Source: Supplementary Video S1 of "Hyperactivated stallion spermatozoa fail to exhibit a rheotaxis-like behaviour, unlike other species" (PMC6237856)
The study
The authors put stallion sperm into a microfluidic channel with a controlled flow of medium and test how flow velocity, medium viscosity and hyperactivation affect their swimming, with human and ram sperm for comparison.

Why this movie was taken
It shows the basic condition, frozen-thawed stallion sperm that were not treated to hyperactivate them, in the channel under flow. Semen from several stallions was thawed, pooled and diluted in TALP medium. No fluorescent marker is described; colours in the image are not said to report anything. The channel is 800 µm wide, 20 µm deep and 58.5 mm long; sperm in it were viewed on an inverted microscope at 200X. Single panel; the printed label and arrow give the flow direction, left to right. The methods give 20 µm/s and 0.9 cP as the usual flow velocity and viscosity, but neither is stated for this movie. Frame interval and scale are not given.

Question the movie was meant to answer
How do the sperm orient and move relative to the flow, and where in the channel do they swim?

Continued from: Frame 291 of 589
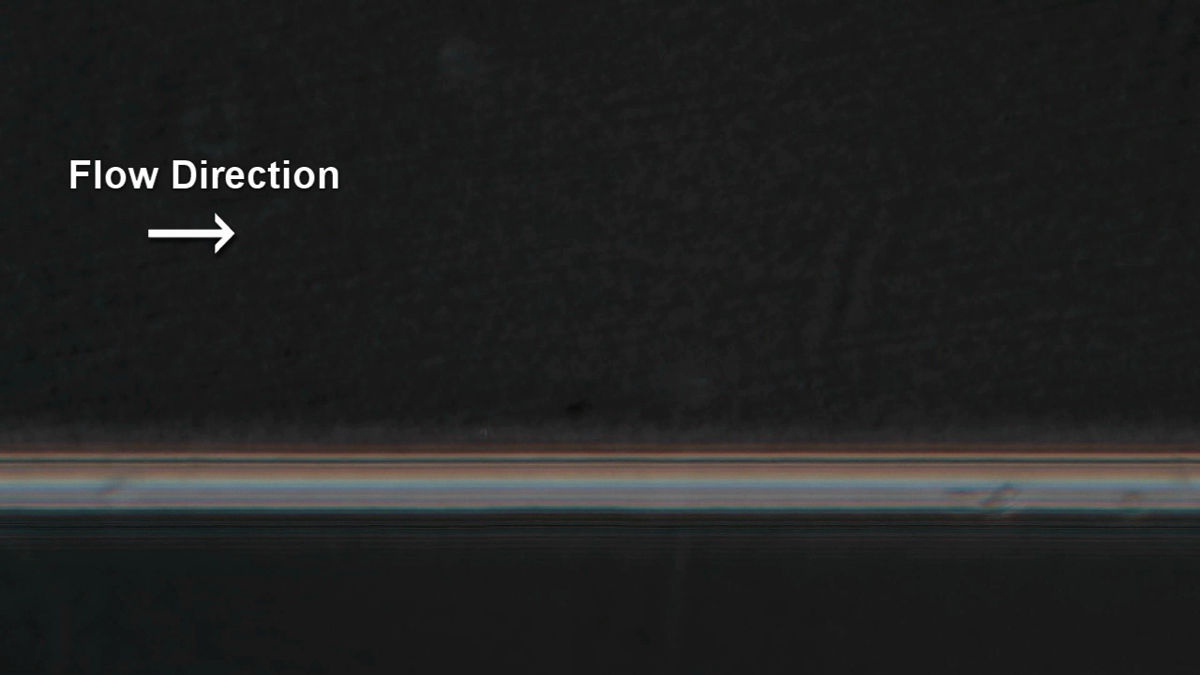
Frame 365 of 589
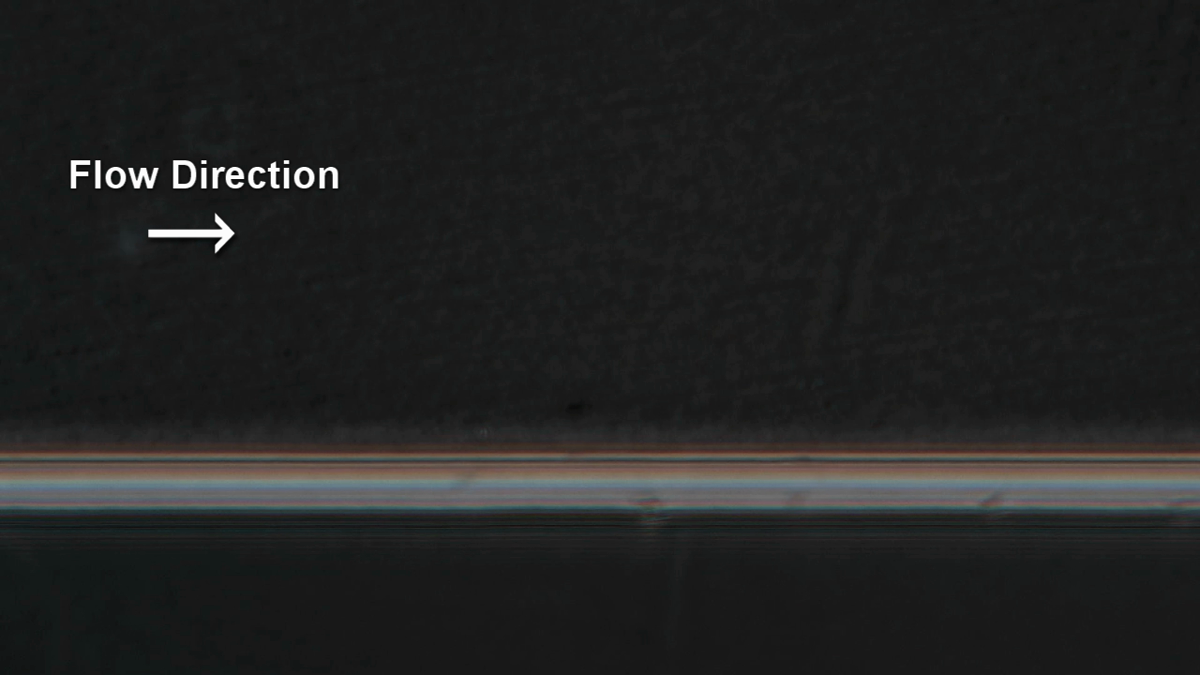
The free sperm that had levelled off beside the side wall turns away rather than settling there, so nearness to the wall does not ensure capture. It first runs alongside the wall, then veers far out into the lumen in uneven oblique steps, and ends as the faint cell near the upstream end, edging slightly back wallward. Partway out it sharpens, showing a bright head upstream and a short tail behind, again the posture expected for rheotaxis. Its wandering course probably reflects small changes in beat asymmetry or depth.

Within the wall band, two sperm that left the fixed mark's neighbourhood advance upstream and separate. The leader keeps pace with the free swimmer and shifts toward the lumen side. The follower covers roughly half as much ground and ends at the band's outer edge with a changed outline, perhaps rolling or dragging in a corner. The fixed mark remains in place as these cells leave, further evidence that it is stationary.

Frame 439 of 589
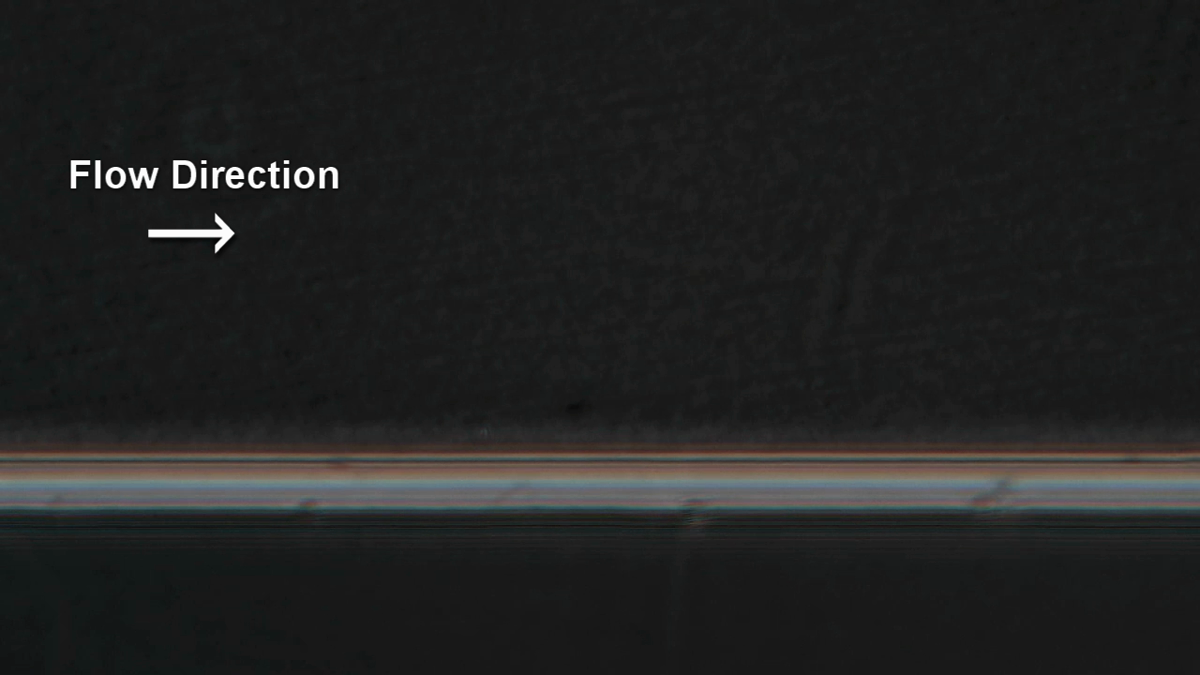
Upstream traffic is now concentrated at the side wall, with no clear free sperm left in the open lumen by the end. The earlier wanderer turns strongly wallward, moving about as far across the current as against it before leaving, another large course change without downstream sweep.

The follower that lagged at the band's outer edge first creeps, then speeds up and slows again, so its earlier lag was temporary; intermittent wall drag or a varying beat could explain this. A faster cell from behind probably overtakes it, although their marks merge as they meet. Sperm can therefore share the wall region without queuing.

One sperm just off the wall outpaces a neighbour within the band, perhaps because it has less wall drag. Another flashes beside the wall, and a mark later appears farther upstream on the band's lumen side. This could be an arrival at the wall, but continuity is uncertain.

Newcomers pass the fixed mark, which remains in place.

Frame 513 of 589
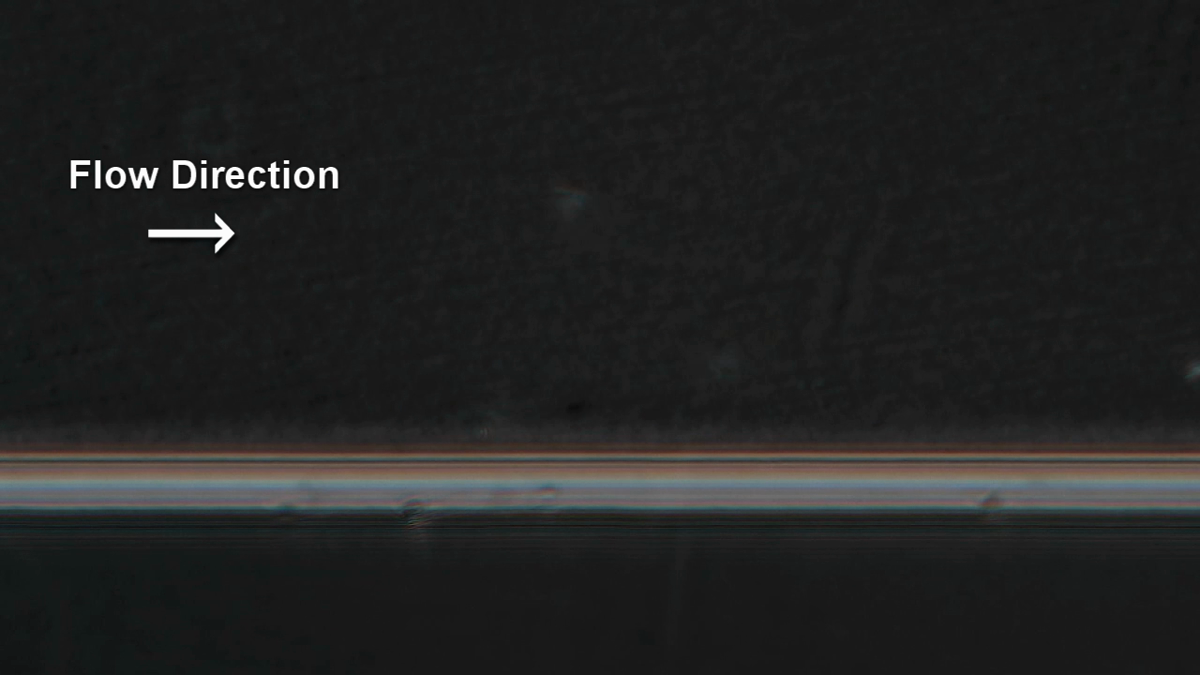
A wall sperm becomes stuck during this interval. Near the band's outer edge a cell slows and pauses; a second drops in from just off the wall and overlaps it, and the two move upstream together. A few frames later one stops dead, probably the outer one, while the other carries on. The stopped cell has not shifted since and shows no detectable beating. Contact with wall or neighbour may have lodged its head.

Another band cell farther upstream behaves differently. It halts at the start, keeps wriggling on the spot for about 60 frames while others pass, then creeps forward. Flow does not carry it back, so it is lightly caught or swimming just hard enough to hold.

Free sperm are also repopulating the lumen, so the earlier concentration at the wall was temporary. One enters from downstream and swims steadily upstream while edging farther out. Another, first just off the wall, peels outward. A third hugs the wall at about the speed of the first, and a fourth appears at the downstream edge. The first outpaces the slower band cells, but at least one band cell near the outer edge is faster still, so the wall does not slow every swimmer. The fixed mark stands alone again after the overlapping newcomer moves upstream.

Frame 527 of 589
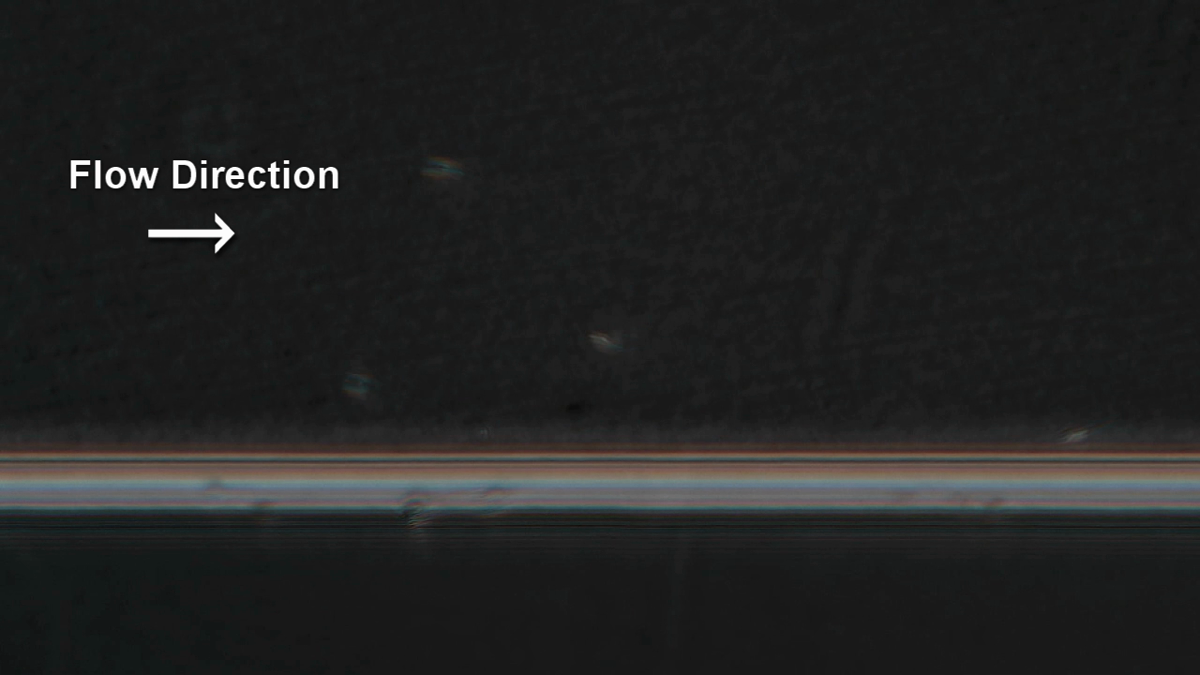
Sperm are being exchanged at the side wall while the free swimmers gain ground against the flow. The cell that had just entered downstream first cuts steeply wallward, then levels off at the wall's edge. This is what a surface would do by blocking sideways motion and realigning the swimmer, though it may yet leave. Meanwhile the earlier wall-hugger peels into the lumen, joining the two cells already drifting outward. The arriving cell and one of the outward swimmers appear as slanted streaks aligned roughly with their paths, supporting self-propelled steering.

The free swimmers advance at nearly matching rates, but cells within the wall band vary: one overtakes the creeping neighbour, and another is slower than most free swimmers. Wall drag or weaker beating could explain this. The sperm that stuck at the band's outer edge holds still as others pass. The downstream fixed mark also stays, as a fainter mark moves upstream from it.

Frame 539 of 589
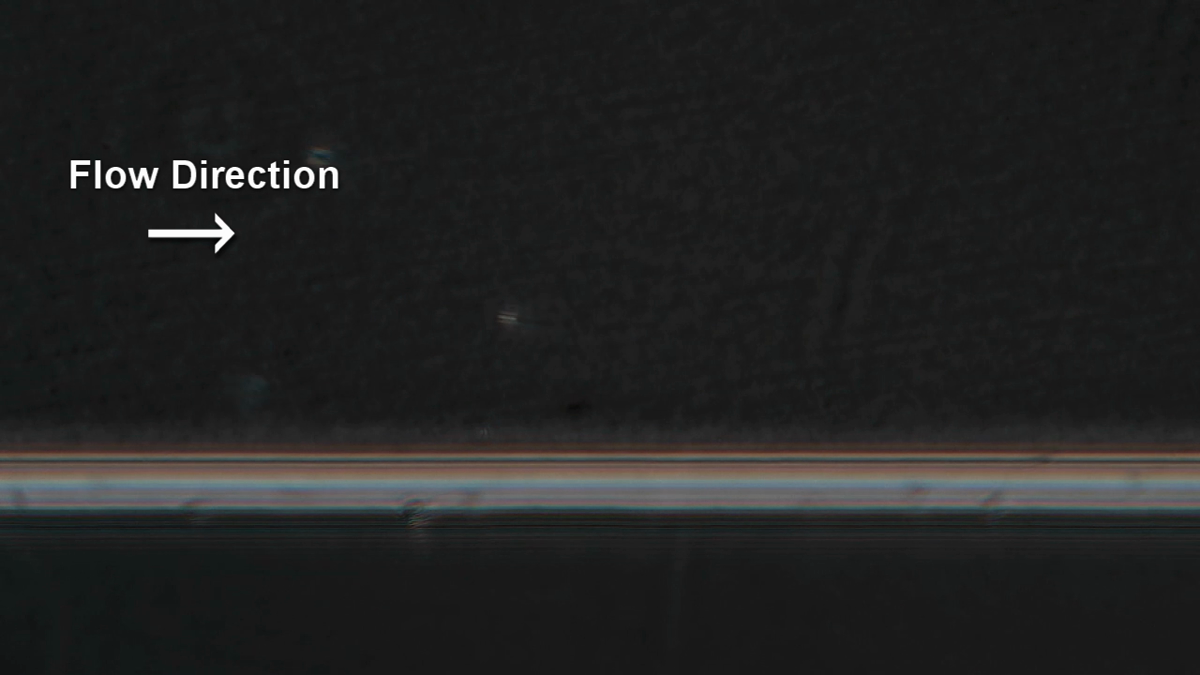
A sperm has come in against the current's usual traffic: late in this interval one enters from the upstream end within the wall band and moves downstream. Its dark mark slants the opposite way from its neighbours', as if its head were pressed to the wall facing downstream. It is probably swimming rather than only drifting, given that slant and the slow flow expected beside a wall.

The cell that had levelled off at the wall's edge now joins the wall. It can be followed as it changes from a pale spot to a dark mark on the band's lumen side, and for several frames it slows to less than half the free swimmers' pace. Contact drag would explain the slowing; whether it stays is unknown.

The other three free swimmers keep gaining upstream. Two continue outward, while the former wall-hugger levels off parallel to the wall. Within the band, one cell nearly stalls just downstream of the stuck sperm, while others advance at different rates. The downstream fixed mark holds.

The three free sperm flash nearly in step here, which is what cells rolling at similar rates would do for a while; by the end their flashes fall a frame or more apart.

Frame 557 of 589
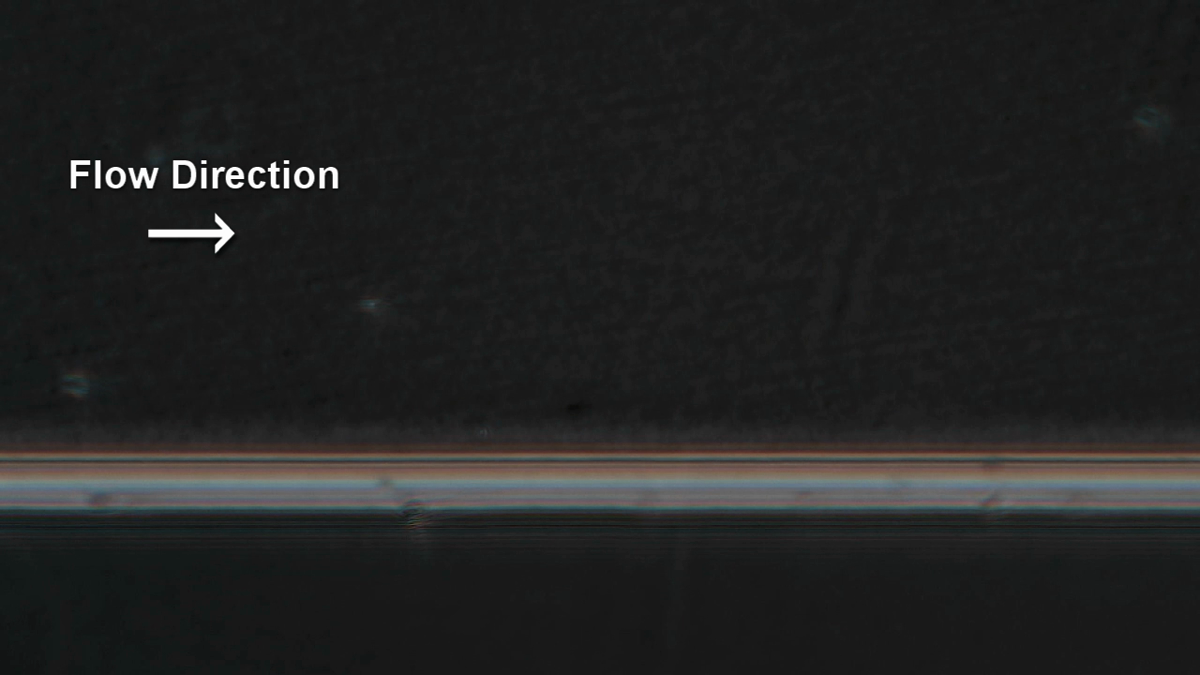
A sperm travelling downstream along the wall meets the upstream traffic and passes through it. The cell that came in from the upstream end keeps its reversed slant and moves steadily with the flow, first crossing one upstream swimmer and then merging with another as they meet. It covers ground nearly as fast as the upstream cells do in the other direction, so upstream swimming is a strong bias but not universal.

The cell that joined the side wall stays with it, moves deeper into the band and has regained roughly the free swimmers' pace, so its slowing on arrival was brief. A different band cell has shifted to the lumen side behind it.

Beside the wall, the free sperm that had levelled off dips wallward, then turns outward again without losing ground to the flow, so even close approaches remain reversible. The other two outward swimmers keep going upstream. A fresh sperm enters far out in the lumen and slants farther from the wall while moving upstream.

The cell that nearly stalled just downstream of the stuck sperm resumes swimming and passes it, so its stall was temporary. The stuck sperm does not move, and the downstream fixed mark also holds as another sperm arrives behind it.

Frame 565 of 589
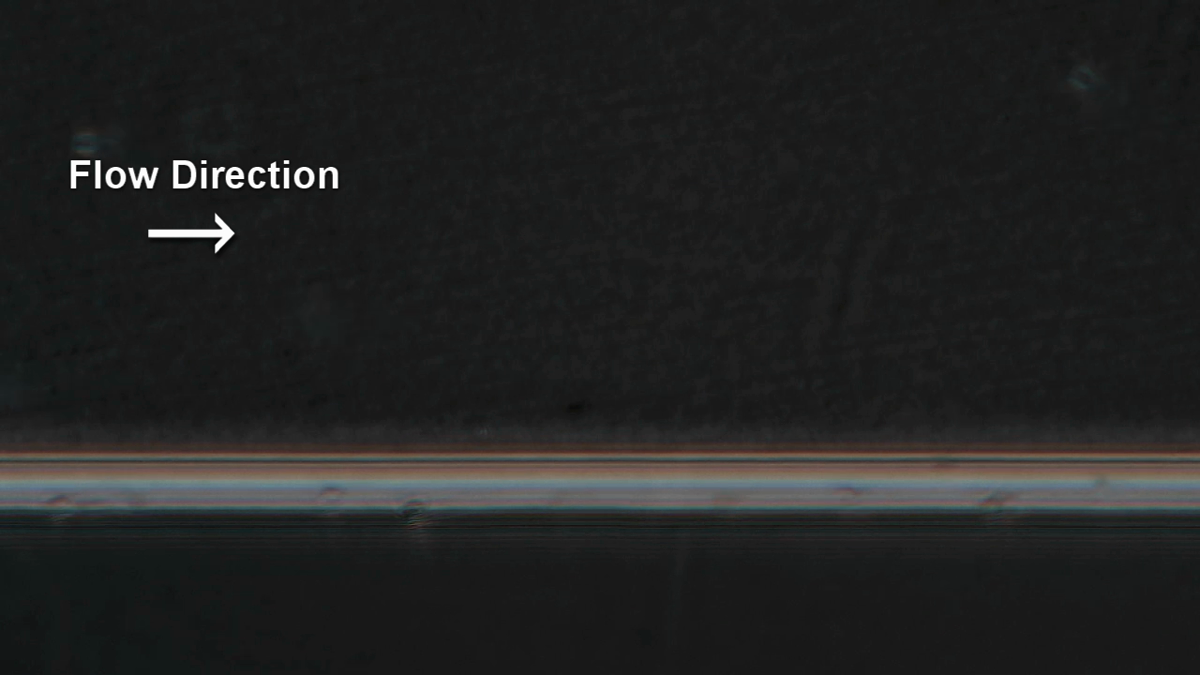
Most sperm keep outpacing the current while steering independently, and the one wall cell going the other way separates from the traffic it met. Near the upstream edge two marks merge and part: a dark mark continues upstream, while the reversed, oppositely slanted sperm emerges on its downstream side and carries on with the flow. That meeting explains what could look like one cell stalling and jumping ahead.

The newest lumen cell moves outward and upstream, gaining roughly half as much ground sideways as upstream. The middle swimmer dips wallward, then curves outward, which makes its net upstream progress a little slower. Partway through, its bright head faces upstream with a faint tail behind, the rheotactic posture again. The former wall-hugger stays almost parallel to the wall and is now reaching the upstream edge.

The cell that joined the wall keeps roughly the free swimmers' pace, so wall contact has not slowed it lastingly. Other band cells advance at similar rates, and one pulls upstream of the stuck sperm, which holds still, as does the downstream fixed mark.

The middle swimmer brightens and fades while others do not match it, so rolling or depth changes explain its flashing.

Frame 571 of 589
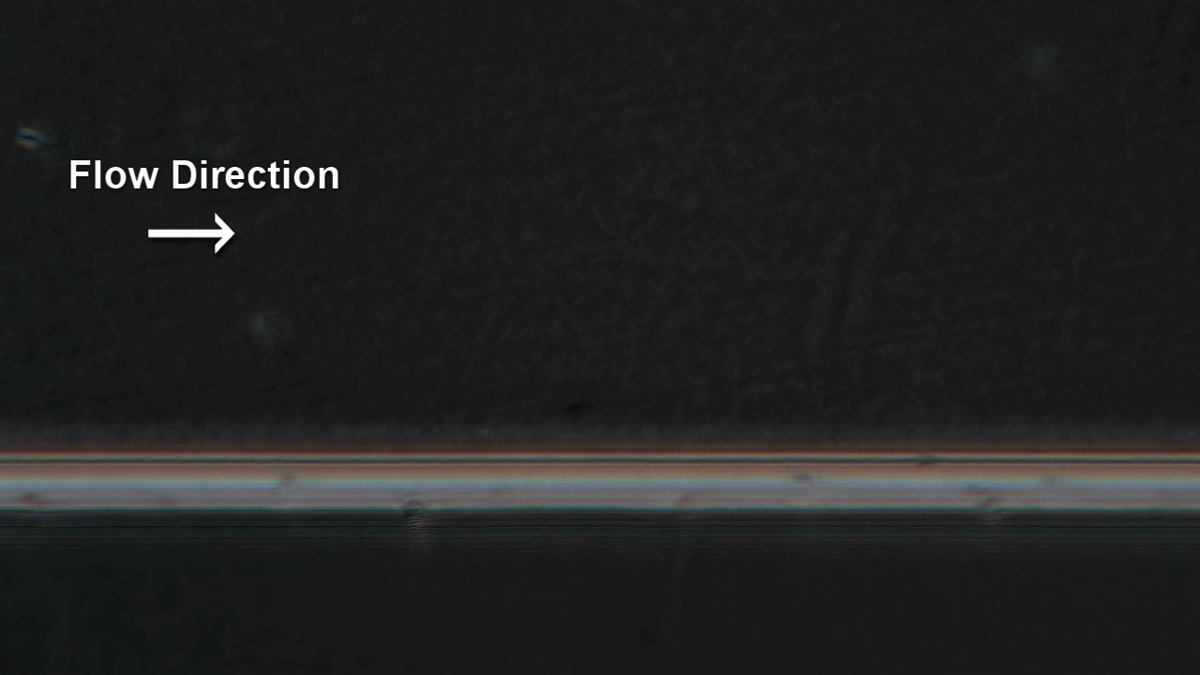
Sperm along the side wall are keeping pace with those in the lumen, so being near the wall does not by itself slow a cell. Several marks in the wall band gain about as much ground as the free swimmers, and the cell that joined the wall earlier is one of them, now toward the band's lumen side. A different cell on the lumen side, behind it, has slowed to less than half that pace, perhaps through intermittent contact or a varying beat.

The reversed sperm continues downstream within the band, alone in its direction, still with its slant opposite to the rest.

In the lumen, the middle swimmer has ended its outward curve and goes almost straight upstream, with a slight wallward drift. Its head sharpens briefly, then blurs, consistent with rolling or a depth change. The newest cell still slants outward, the most upstream one holds a nearly level course, and the former wall-hugger has left upstream.

The stuck sperm and the downstream fixed mark stay in place, the latter as another sperm closes in from behind.

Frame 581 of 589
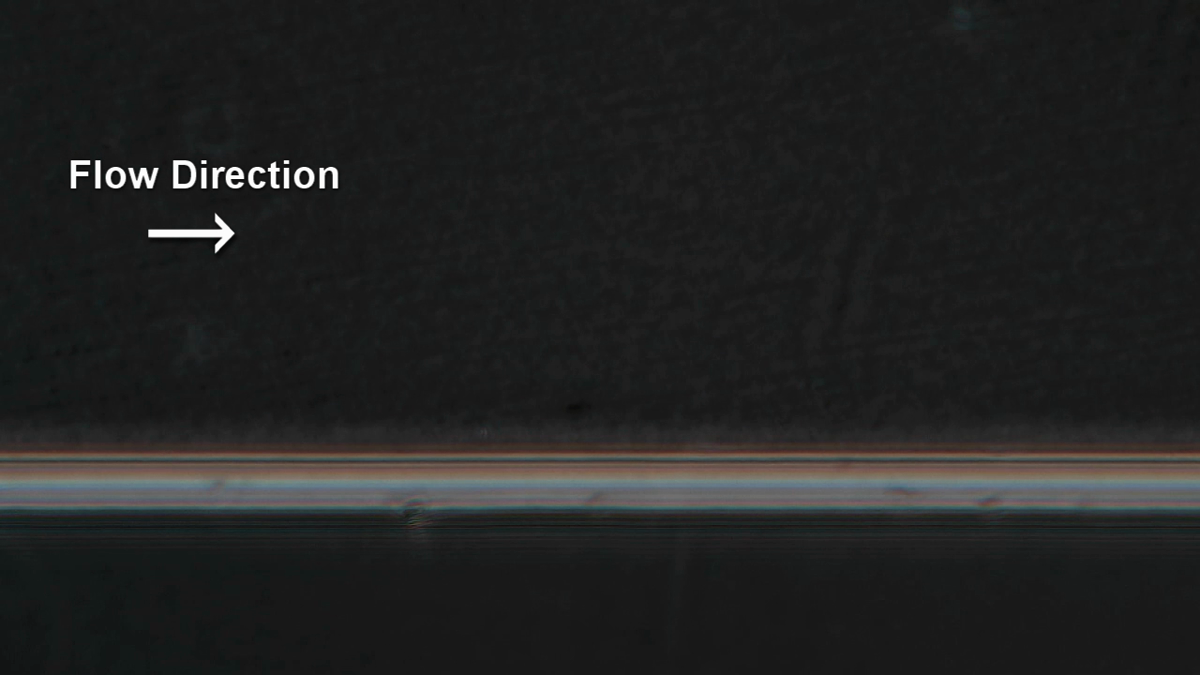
The sperm that joined the wall lets go again. Its mark moves to the band's lumen side, then turns from dark to pale as it lifts just off the wall, still heading upstream without slowing. It had stayed about 40 frames and travelled roughly a quarter of the field along the wall, so capture here is short-lived wall following rather than trapping.

Band sperm still match the free swimmers' pace, including one on the lumen side that was slow before, so its lag was temporary. The reversed sperm keeps going downstream and overlaps an upstream swimmer as they pass.

The middle swimmer continues mainly upstream with a slight wobble and little net wallward drift. Its head flashes as a sharp streak along the swimming axis, fading in between without matching flashes from the newest cell. Repeated flashes fit a flattened head rolling with the beat, though depth changes remain possible. The newest cell still slants outward and is nearly out of view, while the most upstream free sperm has left against the current.

The stuck sperm and the downstream fixed mark hold. Near the latter, a second mark now lies clearly upstream, so a passing sperm overlapped it before and separated.

